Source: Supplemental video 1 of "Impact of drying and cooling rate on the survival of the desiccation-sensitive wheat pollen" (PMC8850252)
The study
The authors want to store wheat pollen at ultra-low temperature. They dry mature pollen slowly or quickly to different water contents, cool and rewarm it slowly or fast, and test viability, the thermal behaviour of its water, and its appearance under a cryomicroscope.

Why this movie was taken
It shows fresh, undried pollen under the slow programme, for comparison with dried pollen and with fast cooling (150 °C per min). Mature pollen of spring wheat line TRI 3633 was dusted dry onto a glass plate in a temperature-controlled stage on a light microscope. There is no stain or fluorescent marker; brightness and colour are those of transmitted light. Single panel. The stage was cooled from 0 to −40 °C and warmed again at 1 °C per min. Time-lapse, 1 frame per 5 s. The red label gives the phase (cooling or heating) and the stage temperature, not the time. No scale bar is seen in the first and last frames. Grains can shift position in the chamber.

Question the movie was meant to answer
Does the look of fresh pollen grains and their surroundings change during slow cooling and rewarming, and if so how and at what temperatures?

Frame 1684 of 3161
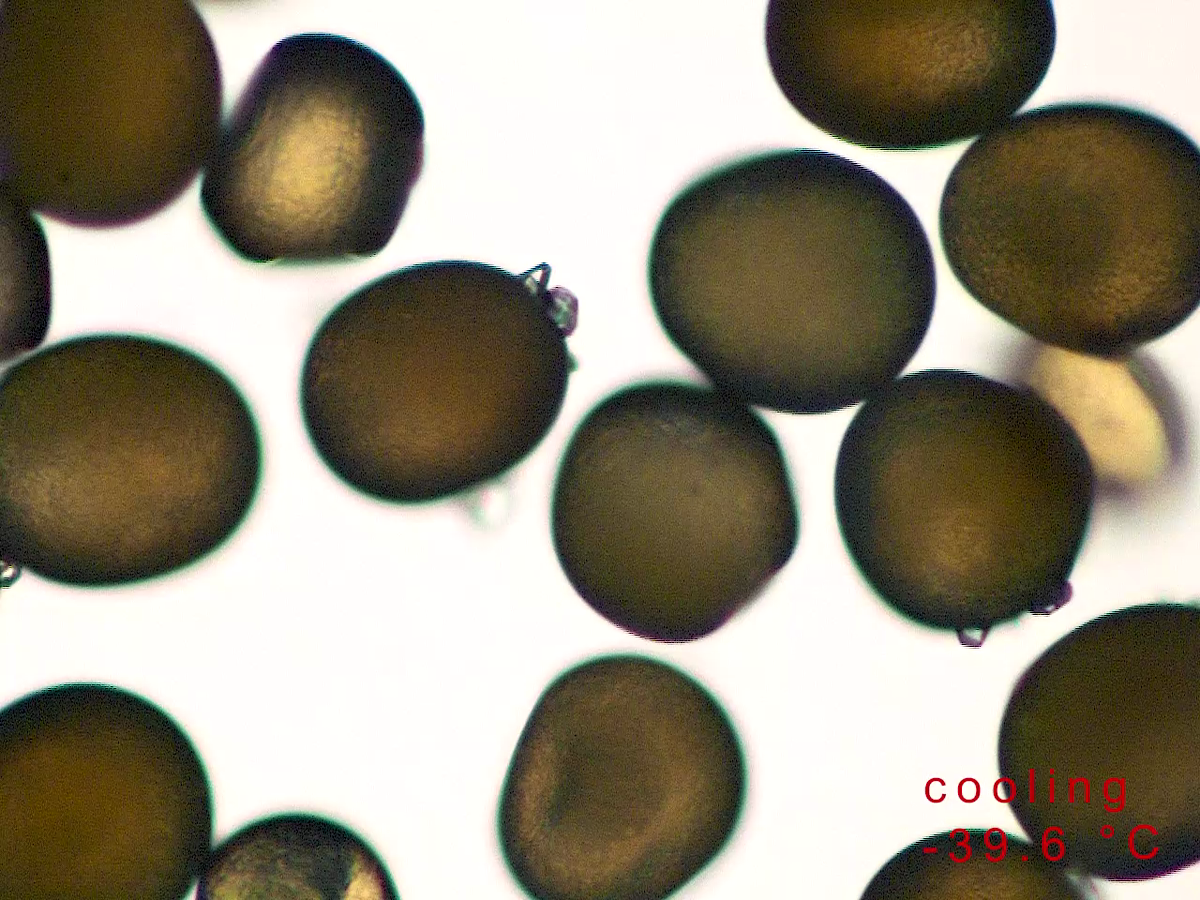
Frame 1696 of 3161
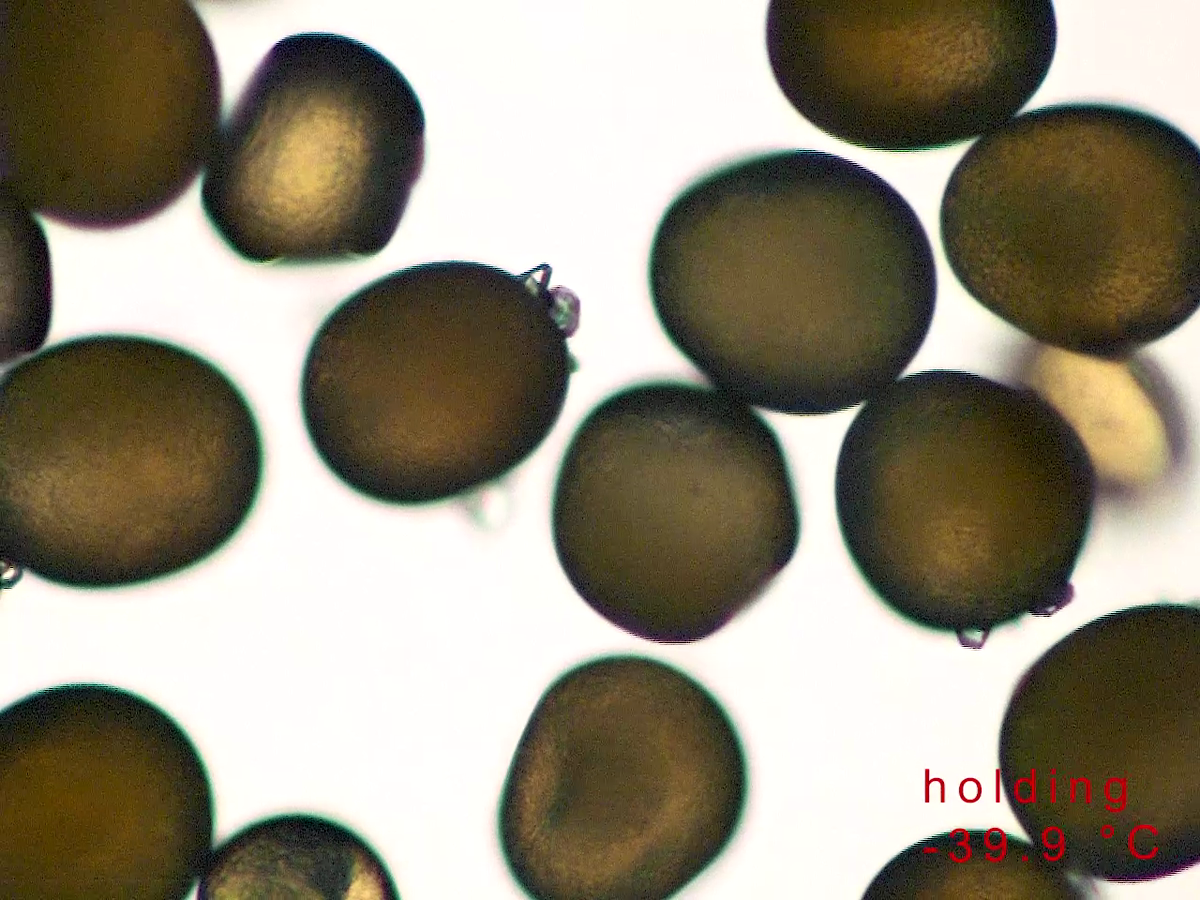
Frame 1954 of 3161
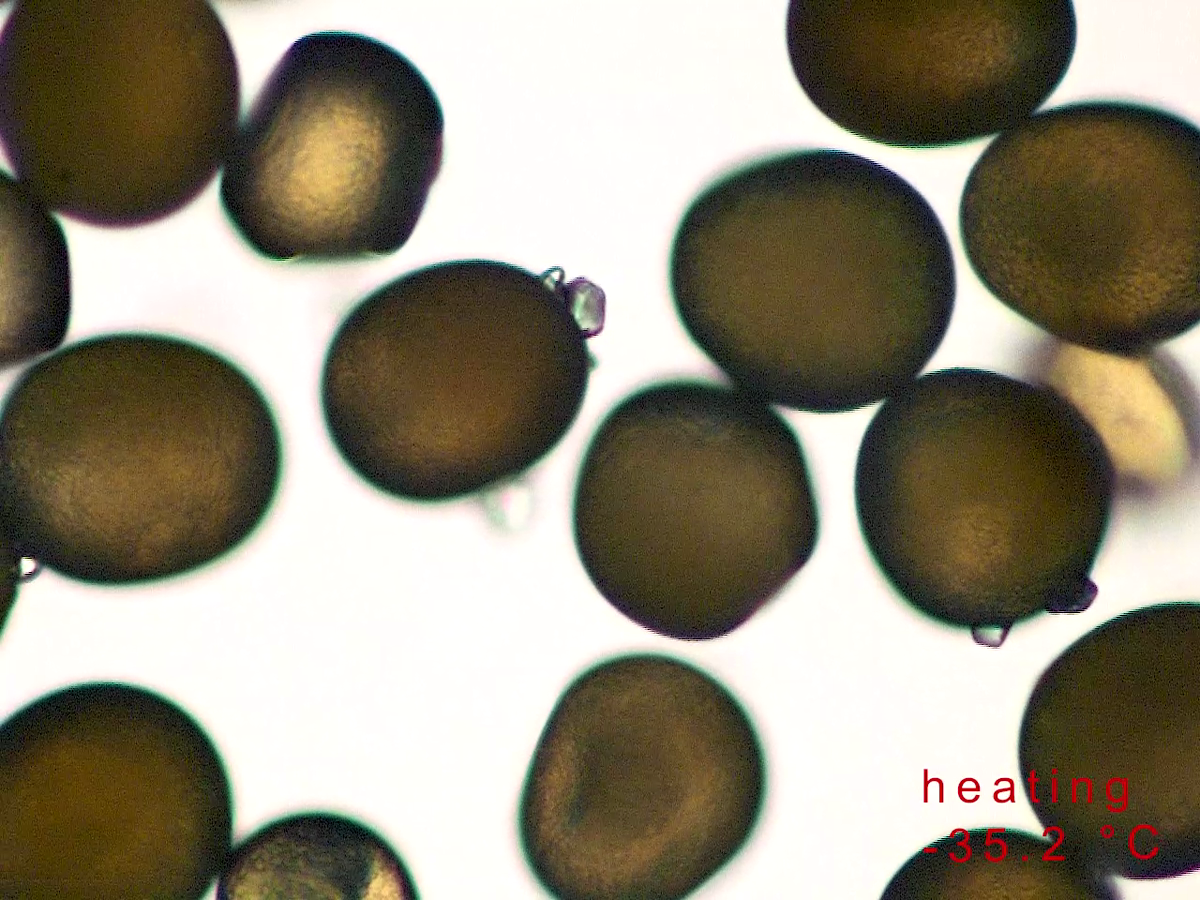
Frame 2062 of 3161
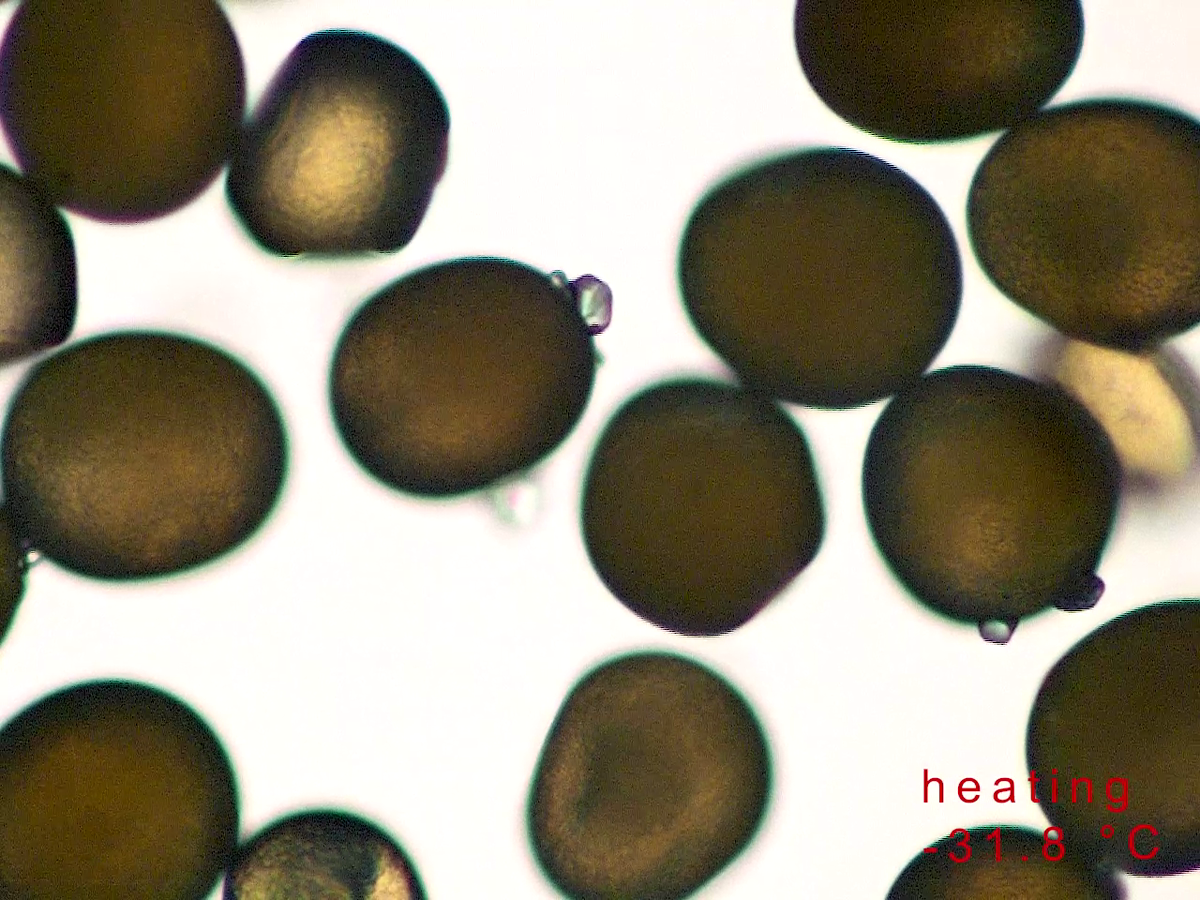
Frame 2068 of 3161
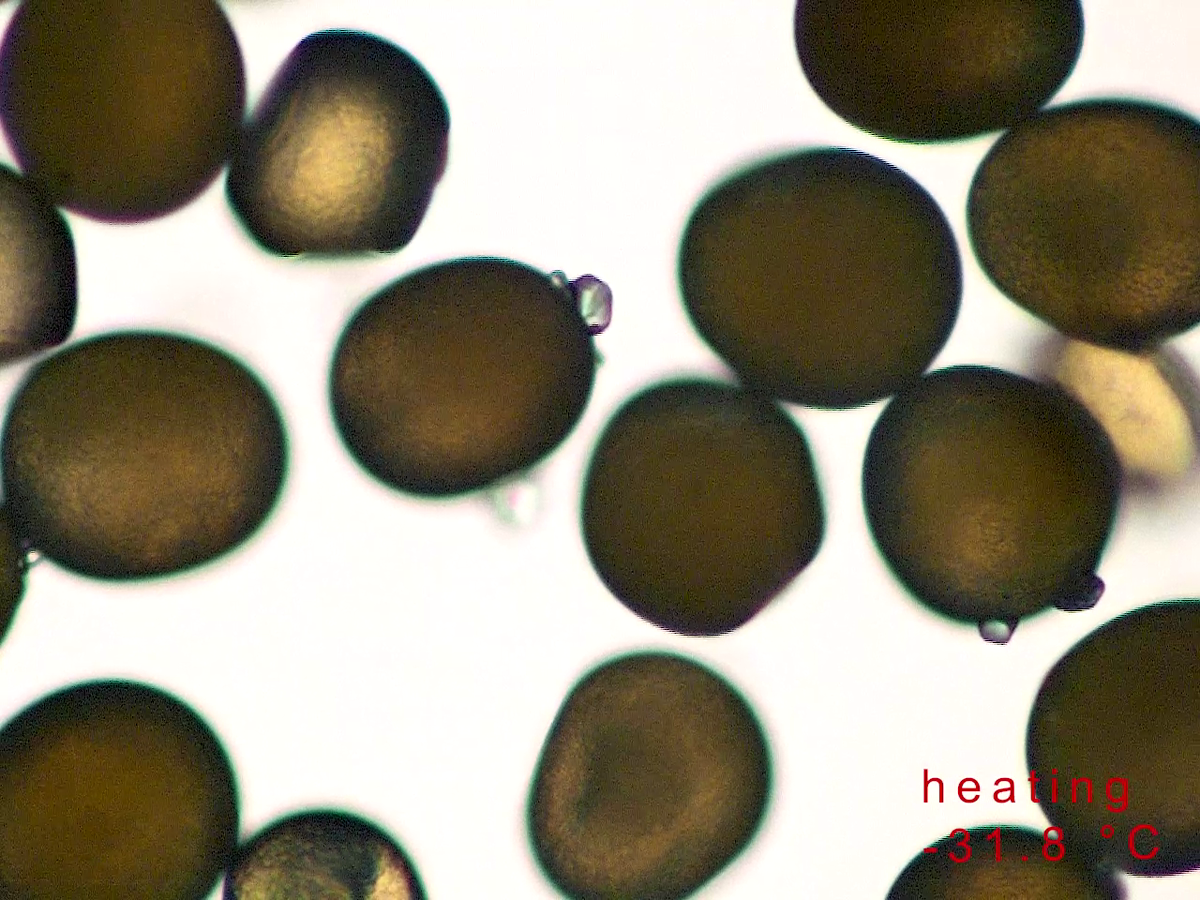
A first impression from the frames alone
The grains that freeze coldest also lose visible ice at a lower temperature, so one property, perhaps sap concentration, may set both. Seen: the isolated grain, left oval and most others darken at about −33 to −35 °C. The trio's lower and upper-left grains darken only at −38.2 and −39.2 °C. On warming, these two clear between about −6.8 and −4.6 °C without visible large crystals. The left oval and isolated grain still hold ring-like or plate-like bodies until about −3 to −2.5 °C. The late-freezing grains are therefore about 4–5 °C lower on freezing and about 2 °C lower on clearing. Known: solutes depress the ice nucleation temperature more than the melting point, often about twofold in homogeneous freezing. Inference: these two grains may hold more concentrated sap. This competes with the notes' view that they only nucleated by chance later and so formed finer ice. The lower-centre grain breaks the pattern by clearing from about −18 °C, but it seems to lose much water as vapour while frozen. Very few grains support the comparison.

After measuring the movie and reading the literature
Late-freezing pollen grains also thaw at lower temperature
In this film the two wheat pollen grains that froze at the lowest temperatures also cleared at fairly low temperatures on warming, and among 36 grains of another film late freezers tended to blacken and begin clearing colder, but two other films do not show it and no grain's water content was measured.

Each dry-mounted wheat pollen grain supercools as a separate droplet; touching grains did not freeze together. Are the grains that hold out longest merely lucky, or different? Two tests that would decide, single-grain water or sugar content and repeated cycles, cannot be run on these movies, so cause stays inferred.

The first reader's timings hold. Eight of eleven scored grains flash dark at -33.7 to -34.7 °C; two trio grains wait until -38.2 and -39.2 °C and a third, at the top right, until -36.7 °C. On rewarming the trio pair clears at -5.2 and -4.7 °C, the left oval and isolated grain at -2.2 and -2.4 °C. But three of eight ordinary freezers clear about as low as the late pair or lower, and over ten grains the correlation is only suggestive (rho 0.61, p 0.06). A cleaner sign, picked afterwards, is early blackening on warming: three of three late grains, none of eight others.

The best support is another movie, of flash-dried pollen cooled fast (title slide). Thirty-six grains freeze one by one at the -40 °C hold. Of the ten latest, nine blacken below -27 °C, against five of 26 earlier ones; the correlations are -0.72 with blackening and -0.63 with half-clearing. There is no spatial trend, and thermal lag would give the opposite sign. Later grains are also smaller (rho -0.52). Correcting for area leaves blackening (-0.61) and half-clearing (-0.47) but little for 90% clearing (-0.27), which is nearest to the reader's measure of final ice loss. Size is therefore not fully separable.

Two movies go against it. In slow-cooled flash-dried pollen four of four frozen grains froze at -31.5 to -33.6 °C, no colder than fresh ones, yet cleared far lower, and the first to freeze cleared first. In fresh, fast-cooled pollen the two late grains cleared among the rest, though tracking failed there. In the main movie, grains that dented or shrank before freezing did not freeze late.

The pattern is therefore seen in one of three usable other movies. A shared hydration state contributing to both events is my best explanation (about 50%), with a chance or nucleation-site component on freezing; fine ice, vapour loss and size remain. The source paper already reports the treatment-mean form and explains falling melting temperature by concentration (Figs 4, 5 and text). What is left as new is the grain-by-grain pairing.

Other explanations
A. Grain size alone (20%): a smaller volume nucleates later and a thinner grain looks clear sooner. FOR: in MOESM4 area correlates with flash order (-0.52), blackening (0.56), half-clearing (0.58) and 90% clearing (0.58). AGAINST: after removing area, flash order still relates to blackening (partial -0.61) and half-clearing (-0.47), but to 90% clearing only -0.27; no p values were computed for the partials. Late main-movie grains are of ordinary size (about 51k and 60k px² among 49-62k). Size may itself reflect dryness, so this is not cleanly separable.
B. Chance nucleation at lower temperature gives finer ice that recrystallises and clears earlier (15%). FOR: smooth late grains without coarse plates, fading early. AGAINST: the trend appears at one hold label in MOESM4; slow-dried grains fade early without cold freezing. Continued internal cooling early in the hold is not excluded.
C. Vapour loss while frozen or thawing sets clearing (10%; likely for individual grains). FOR: lower-centre collapses and clears near -10 °C; MOESM2's lower-left grain froze first and cleared first (-31.5, -18.7 °C). AGAINST: MOESM4 rewarms from -40 to -8 °C in well under a minute and still keeps the order; loss during its 3-minute hold was not measured.
D. Focus, exposure or thermal lag (5%): common to all grains, no spatial pattern, lag predicts the opposite sign.

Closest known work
Nearest and only paper opened: PMC8850252 (source). Same: pollen, and the link of lower water content to lower darkening and thaw temperatures as treatment means and DSC. Left as new: pairing freezing with blackening and clearing grain by grain within one batch (36 grains in one movie). Abstracts only, not opened: PMC5756836 (branches with lower water content froze lower; no single cells in the abstract); PMC5941198 (solutes can enhance or suppress heterogeneous nucleation, so a fixed twofold rule need not hold); PMC4000207 (darkening marks intracellular freezing in a nematode; relevant to rival B); PMC10976881 (nucleation and melting of sucrose droplets, a model system).

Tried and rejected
Area loss after freezing for touching or cut-off grains: watershed areas drift as grains enter view and ellipse fits are unreliable for trio-upper-left, lower-left and right-edge; no claim made. Brightness before freezing, brightness when frozen and fractional flash drop: none relates to flash time in MOESM4 (p>0.35). Fresh/fast MOESM3: automatic flash times invalid because registration across the hold slide failed (50 px jump); by eye grains 1 and 8 darken last, yet half-clear at frames 2336 and 2346, inside the others' 2301-2351, and blacken at 2086, inside 2061-2101: evidence against, n=2. First MOESM4 timing script crashed and was rewritten. Searches found no single-grain pollen study.

